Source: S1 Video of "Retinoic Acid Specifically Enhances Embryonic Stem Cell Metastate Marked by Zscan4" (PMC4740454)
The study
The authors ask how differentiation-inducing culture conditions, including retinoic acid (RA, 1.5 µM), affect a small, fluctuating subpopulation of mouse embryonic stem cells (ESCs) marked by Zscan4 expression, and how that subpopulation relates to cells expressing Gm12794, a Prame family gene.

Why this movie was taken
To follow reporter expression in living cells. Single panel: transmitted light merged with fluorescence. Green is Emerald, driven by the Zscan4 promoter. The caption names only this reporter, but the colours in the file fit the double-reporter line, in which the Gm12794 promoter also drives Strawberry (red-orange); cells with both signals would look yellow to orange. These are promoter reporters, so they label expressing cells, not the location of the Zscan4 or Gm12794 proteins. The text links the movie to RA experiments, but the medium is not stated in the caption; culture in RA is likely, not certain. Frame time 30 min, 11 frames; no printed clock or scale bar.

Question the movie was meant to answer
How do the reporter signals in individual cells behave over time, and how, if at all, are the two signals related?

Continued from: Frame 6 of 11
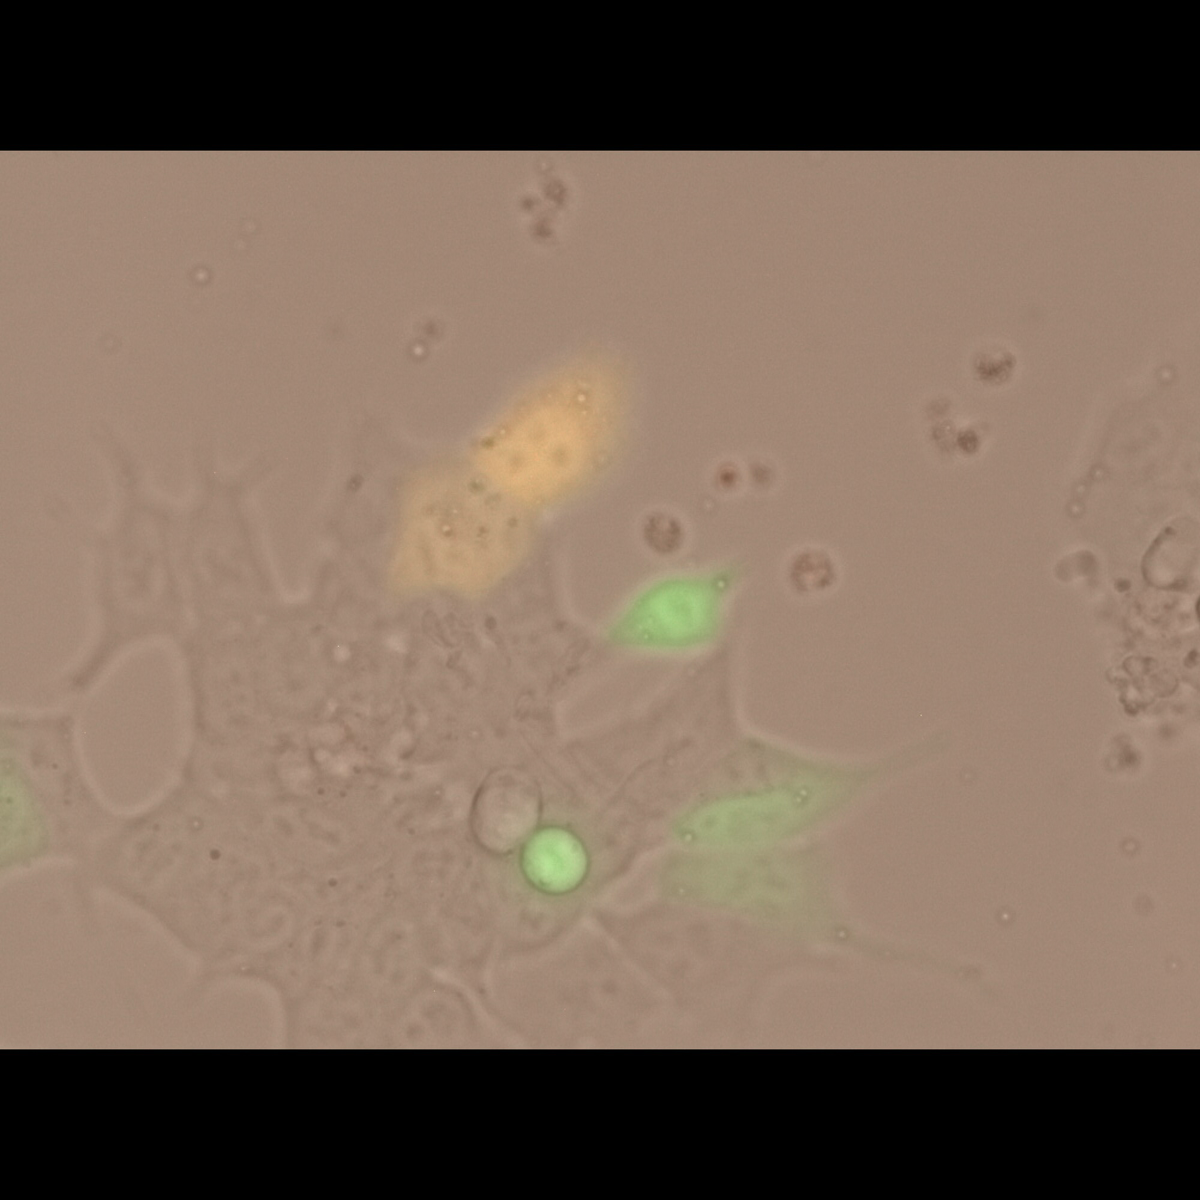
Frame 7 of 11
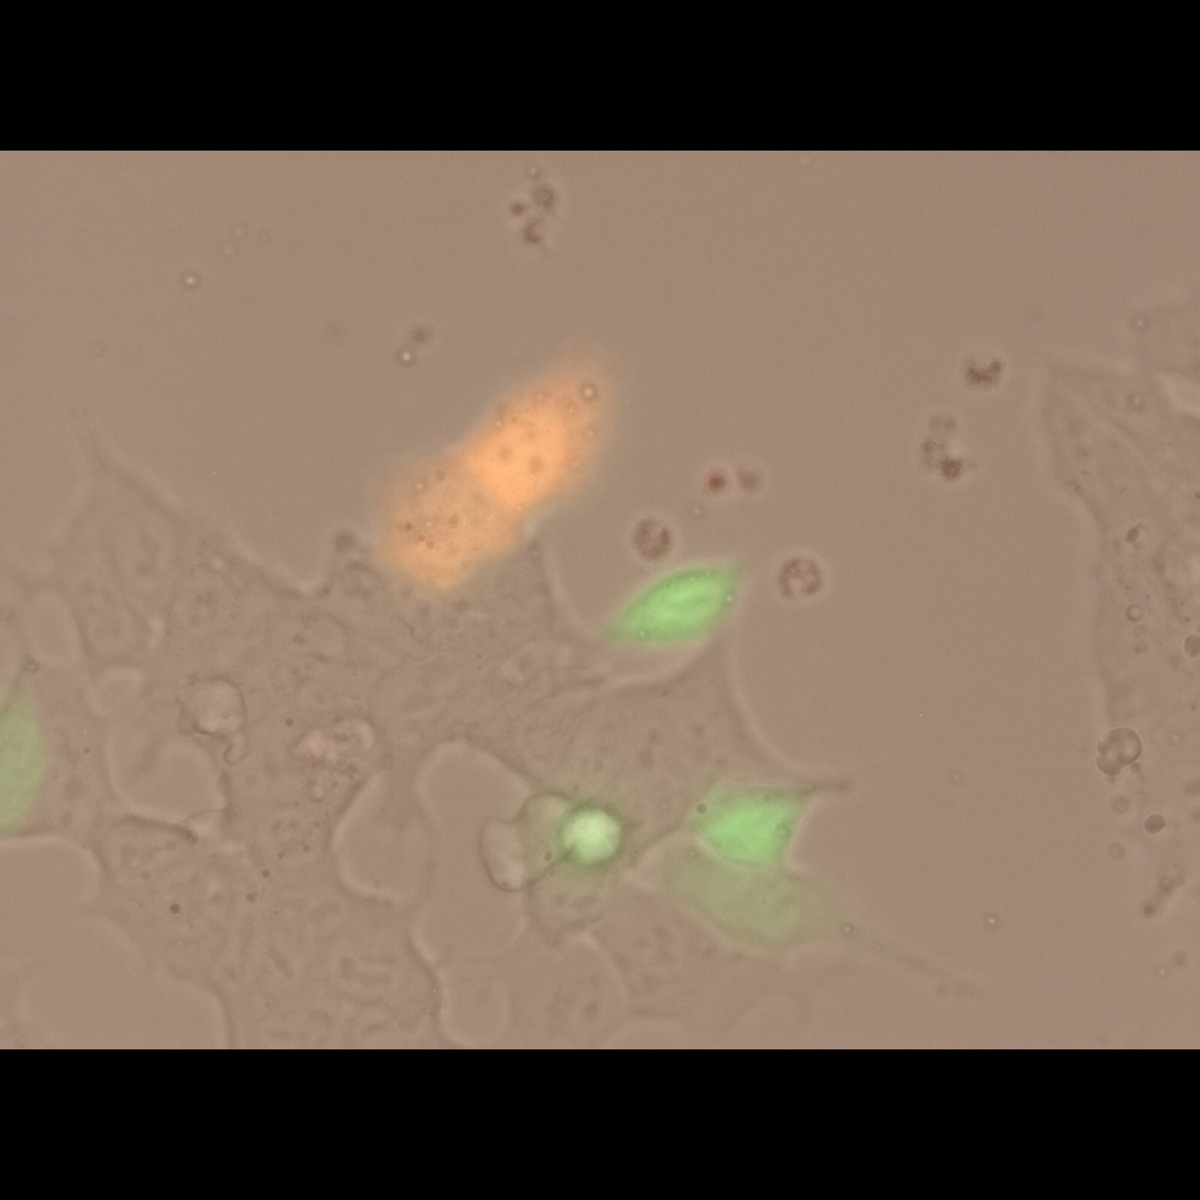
The Gm12794 promoter is probably still driving Strawberry build-up in the upper pair: Strawberry rises by more than half in both cells while their Emerald signal does not fall. The flat cell follows its partner about half an hour behind, so an initially weak expresser can take the same course. Both stay attached with smooth outlines, and dark, nucleolus-like spots in the top cell suggest an intact interphase nucleus. The spindle-shaped middle cell still adds Emerald slowly and shows no Strawberry, so Zscan4 activity has not led to detectable Strawberry there over these three hours.

Of the two lower cells, the upper contracts into a compact polygon and its Emerald roughly doubles in brightness, while its neighbour stays dim. Contraction concentrates Emerald, but the two cells' combined Emerald also rises by about two fifths, so newly matured reporter contributes as well.

The Emerald sphere shrinks by about one sixth in diameter, turns paler and more refractile, and sits against clear, bleb-like bodies. After about an hour round without dividing, it is more likely dying or detaching than in mitosis.

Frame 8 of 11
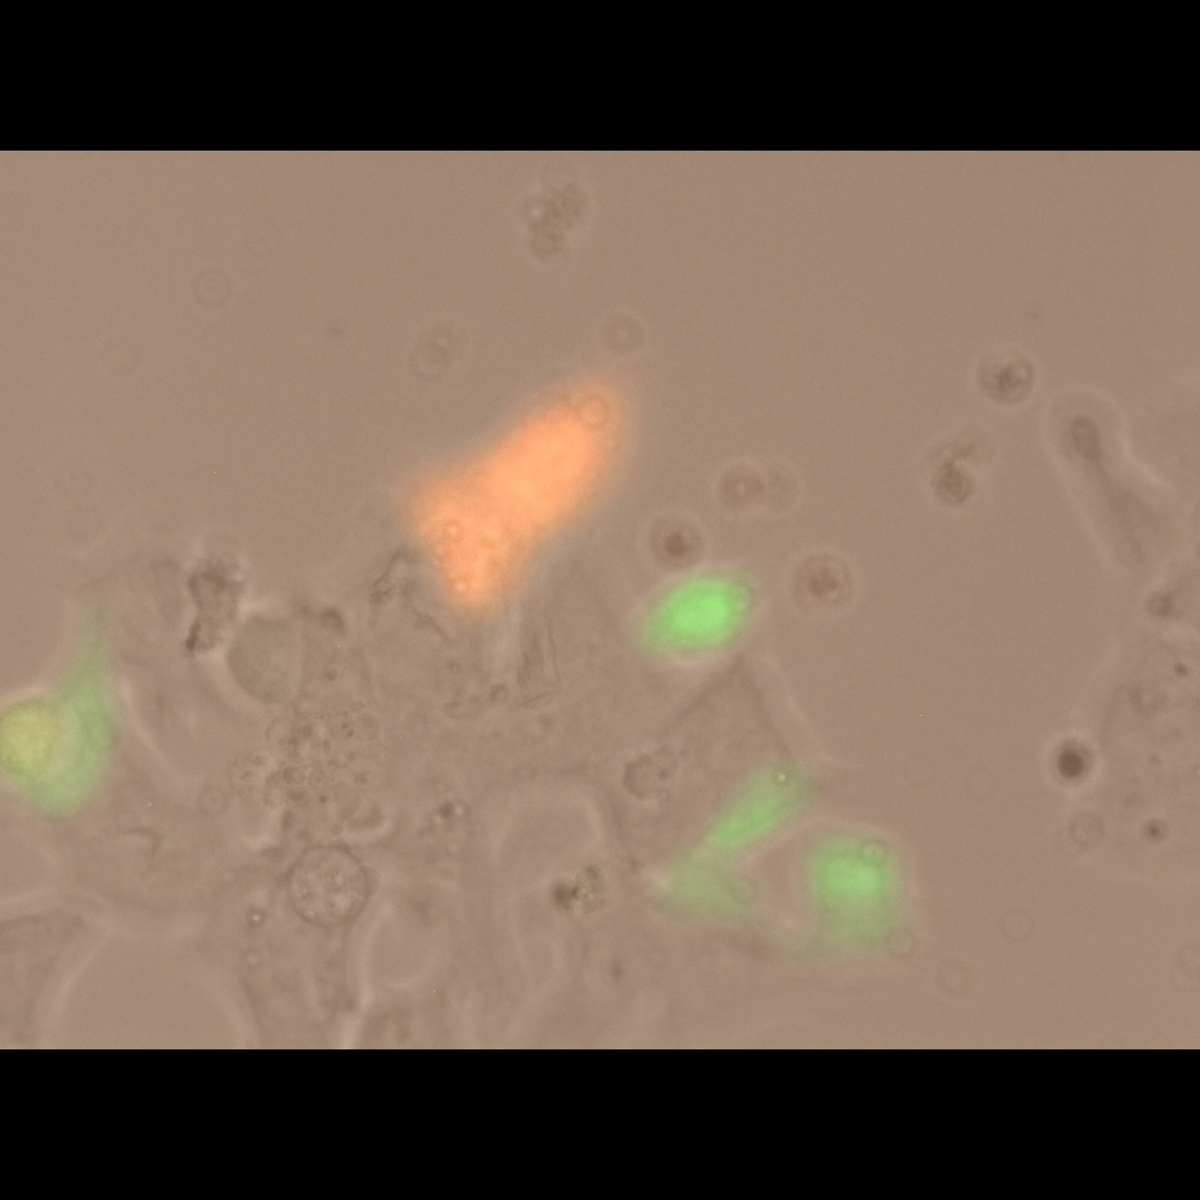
The Gm12794 promoter continues to load the flat upper cell with Strawberry, which nearly doubles again. The pair merges into one nearly even signal as the flat cell contracts into a wedge, which also concentrates reporter; much of that evenness is a display limit, because the top cell already sits near the brightest Strawberry level the movie can show. Emerald persists in both, rising in the flat cell. The middle cell rounds up and gains Emerald, still without detectable Strawberry. Focus has changed, so I trust the balance between reporters more than sharpness.

At the left edge, a round cell with both signals overlaps an Emerald-only cell that extends a process. It may be a second, separate case of mixed reporters, although a dying cell's autofluorescence could look similar. A rounded cell within the colony also carries very weak Emerald.

The Emerald sphere is gone from its place, and a small granular, faintly Emerald-like remnant lies nearby, which favours death and fragmentation. However, three Emerald cells now occupy the lower edge where I counted two. Their combined Emerald rises by less than the sphere contained, which gives its return no clear support; one cell may have divided, or an overlapped cell may have come into view, and this interval is too long to tell.

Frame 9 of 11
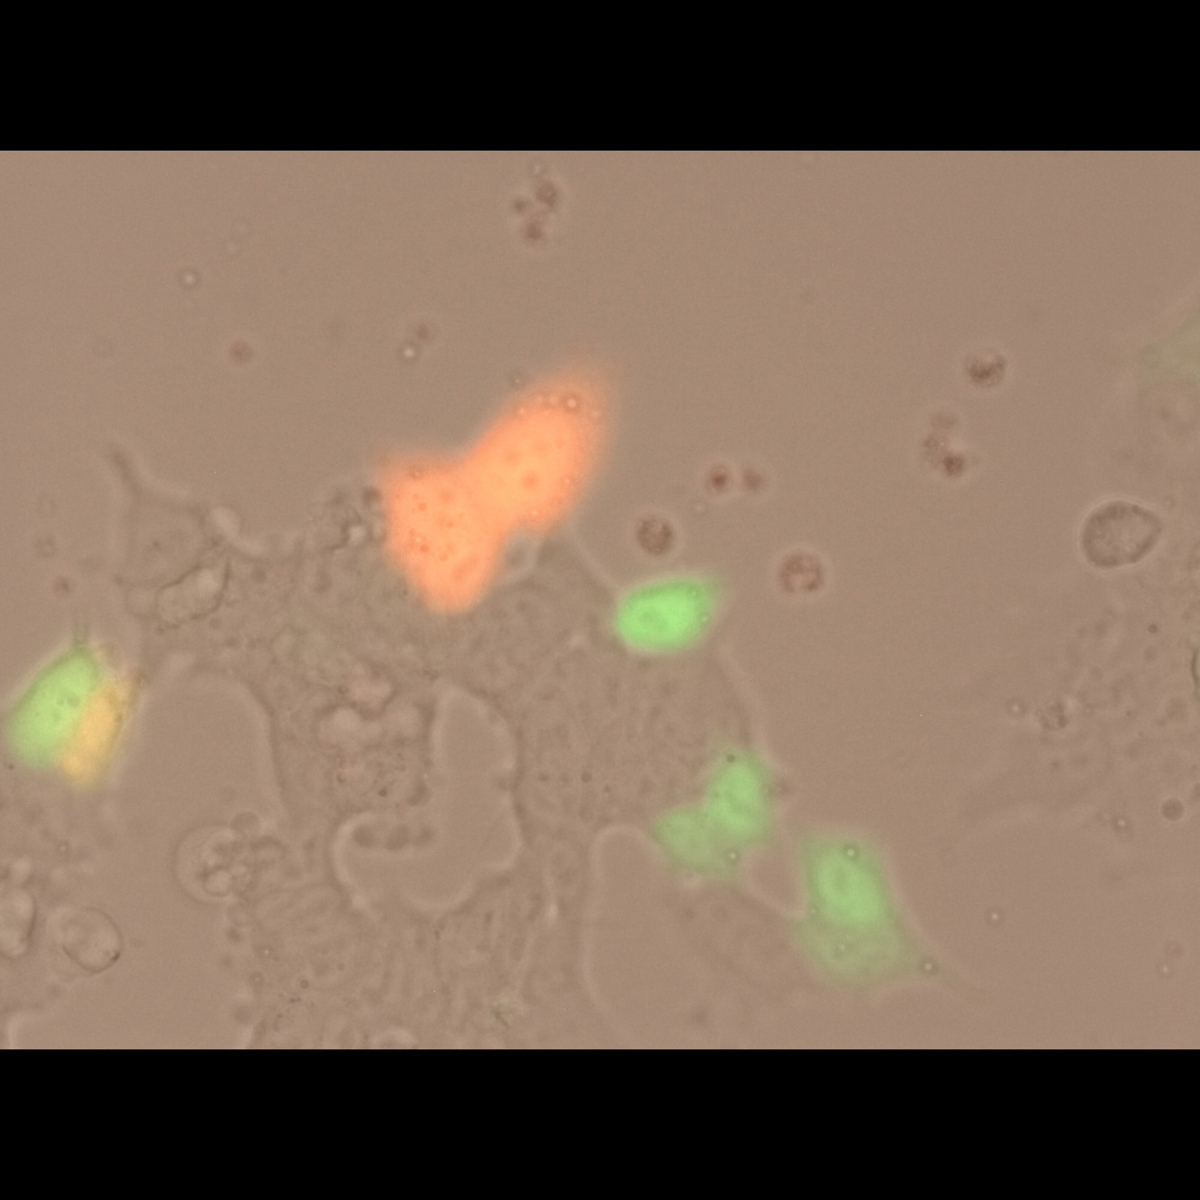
Both left-edge cells now carry the two reporters, which gives Gm12794 promoter activity a second site. One is a wedge with strong Strawberry over Emerald. The other looks Emerald-dominated but has an even, low Strawberry signal across its body, unlike the middle cell, which has almost none; an even level is hard to explain as glow from the wedge. Half an hour ago only one of this pair was mixed and the other was Emerald-only. The two may have swapped sides, but whichever is which, at least one has gained Strawberry after Emerald. Both now look flat and attached, which makes dying-cell autofluorescence unlikely. Their mixed state appears about two hours after the top cell's, although they were out of view earlier.

The upper pair keeps its Emerald under a Strawberry signal that has reached the display's ceiling, so the cells hold both reporters rather than exchanging one for the other, and their relative progress can no longer be ranked. The middle cell remains Emerald-only, with what looks like an intact nucleus, and its Emerald has stopped rising appreciably.

The largest lower Emerald cell flattens and extends a tapering tail, which fits re-spreading or an underlying dim cell coming into view. Meanwhile the unlabelled colony pulls apart, widening cell-free gaps between its lobes.

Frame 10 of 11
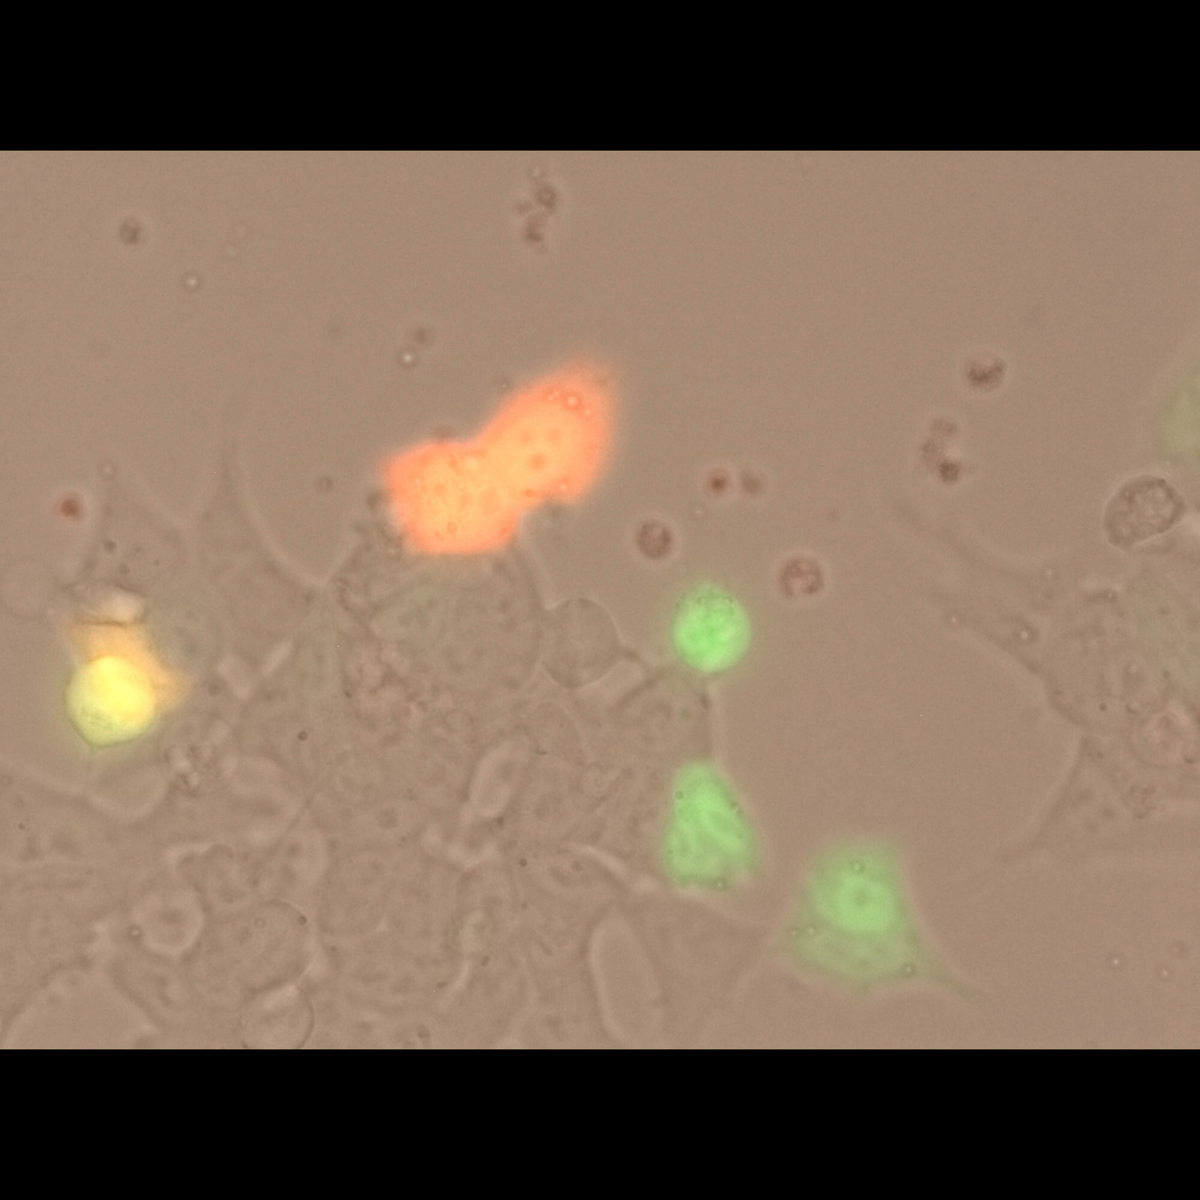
The left-edge cells strengthen the case for Gm12794 activation after Zscan4. The wedge stays Strawberry-rich, and its neighbour rounds into a sphere whose Strawberry roughly doubles. The part of the sphere that projects beyond its partner also carries strong, even Strawberry, so overlap raises the signal where the cells stack but does not account for it all. Its Emerald there hardly changes, so rounding up cannot be the whole cause either: Strawberry alone has gained, as in the upper pair.

The upper pair keeps both reporters. As its lower cell contracts into a block, Emerald brightens there while Strawberry cannot rise further on this display, so its paler interior shows concentrated Emerald, perhaps with some Strawberry spill, rather than loss of Strawberry. The middle cell rounds into a sphere without detectable Strawberry, possibly entering mitosis or loosening; its total Emerald has been level for an hour, so reporter gain and loss are now about balanced.

The two smaller lower Emerald cells press into one compact body with dark creases where they meet. Two flat cells below the upper pair show very weak Emerald just above the unlabelled colony, so further low expressers are present. Unlabelled cells spread across most of the colony's gaps, so its pulling apart was temporary.

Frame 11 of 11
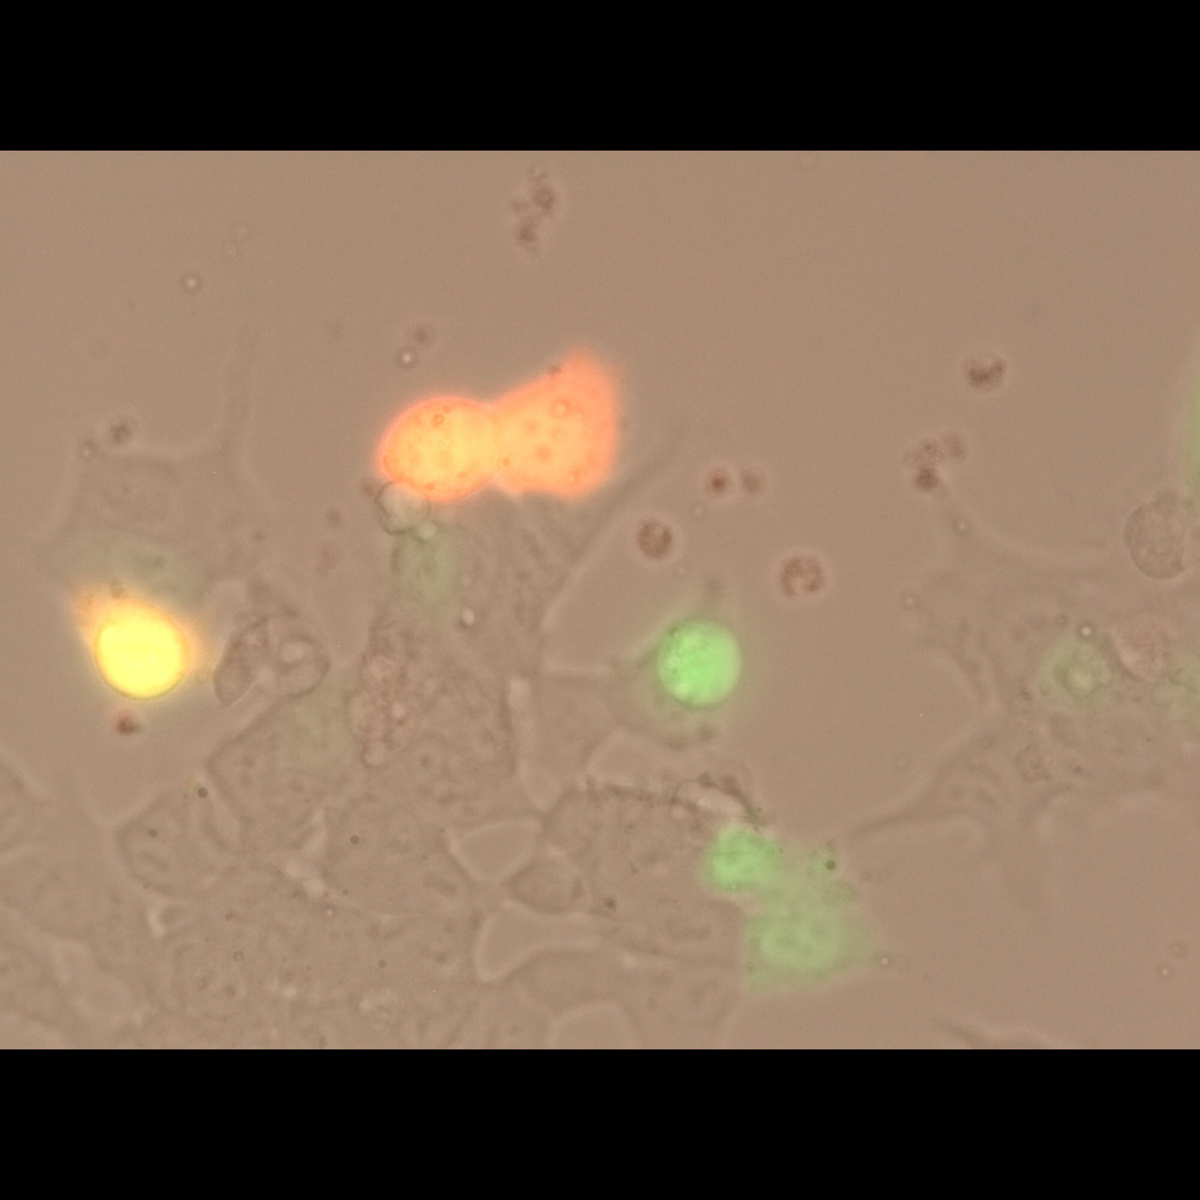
The lower Emerald cells lose nearly half of their combined reporter within this interval. The compact body shrinks to a small bright cell, its neighbour becomes flatter and dimmer, and granular Emerald fragments lie beside them. The middle cell's Emerald stays level, so this is no general dimming; death or detachment of one lower cell is likely, though the act itself was not caught.

Zscan4 promoter activity may be starting in more cells. The flat cell below the upper pair doubles its very weak Emerald, and a cell in the neighbouring colony shows a faint patch. Movement or focus could also reveal low, older reporter.

At the left edge, the sphere brightens to the display's limit for both reporters and lies almost wholly over its Strawberry-rich partner, so this frame cannot separate them; the evidence that it gained its own Strawberry comes from when its rim was free. The upper pair keeps both reporters, with Emerald brighter as its lower cell rounds into a smooth dome. The middle cell stays spherical, undivided and Emerald-only.

Over five hours, the clearest sequence is Emerald first and Strawberry added to it, with timing that differs between cells and no detectable Strawberry in several Emerald cells. I saw no clear reverse order, but the movie cannot show that one gene drives the other.

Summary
In mouse ESCs, individual cells enter the Zscan4-expressing state one by one, and the promoters report this after a delay while fluorescent protein is made and matures. At 0 h, three cells carried clear Emerald and one was faint; none showed Strawberry. Strawberry was first measurable in the top cell at 1 h, was plain by 1.5 h, and appeared more weakly in its flat neighbour at 1.5 h. It then roughly doubled every half hour to hour in both, until it reached the display's limit at 3–4 h. Their Emerald signal did not fall, so these cells added Strawberry rather than exchanging one reporter for the other.

The middle cell took another course: its total Emerald rose more than fourfold by 3.5 h, then levelled off, without detectable Strawberry. The dim lower cells also gained Emerald. One lower Emerald cell became a sphere by 2 h and was lost by 3.5 h, probably through death, and the lower group lost nearly half its Emerald in the last half hour. Two left-edge cells carried both reporters by 4 h. Meanwhile the colony crawled, opened gaps and largely closed them.

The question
The movie answers partly. Reporter output is set cell by cell and changes over hours. In the top cell, Emerald appears first and Strawberry follows (frames 1–7); its flat neighbour does the same from a weaker start. The left-edge pair gives a second case: one of them was Emerald-only in frame 8, both were mixed in frame 9, and the sphere's free rim gained Strawberry by frame 10, although which cell is which is uncertain. The middle cell shows that Emerald need not lead to Strawberry within five hours, which fits the finding that Gm12794 RNA marks only a small fraction of Zscan4-positive cells [PMC3879232]. I saw no clear reverse order.

Strawberry's identity is inferred from the double-reporter line, and it may mature more slowly than Emerald, which would exaggerate the delay. Late Strawberry levels are capped by the display, and some Strawberry may spill into the Emerald signal, hiding a modest Emerald decline. The movie cannot show causation, the full duration of either state, or an RA effect without a control.

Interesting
1. The touching upper cells gain Strawberry almost together, the flat one about half an hour behind (frames 3–8). They may be sisters inheriting a shared state, or share a local signal. The close timing is fairly certain, its cause is not; the touching left-edge pair also becomes mixed close together. Longer lineage tracking, comparing sisters with unrelated touching cells, would test this.

2. Several reporter-positive cells round up without a visible division, and one or two are probably lost (frames 4–8 and 10–11). In other ESC imaging, cells with strong Zscan4 reporter signal were prone to die [PMC4834046], so this could belong to the state itself; mitotic delay, loosened adhesion or light damage could also explain it. My confidence is low. A far-red chromatin marker, a caspase dye and reduced illumination would separate these, with reporter-negative cells as controls.

3. The middle cell accumulates Emerald while the upper pair adds Strawberry at near-constant Emerald (frames 3–7). Zscan4-positive cells may take different paths, or simply be at different stages; persistent Emerald could also outlast transcription. The difference is clear, its meaning uncertain. Destabilised reporters, separate channels, longer imaging and single-cell RNA measurements of both genes would help.

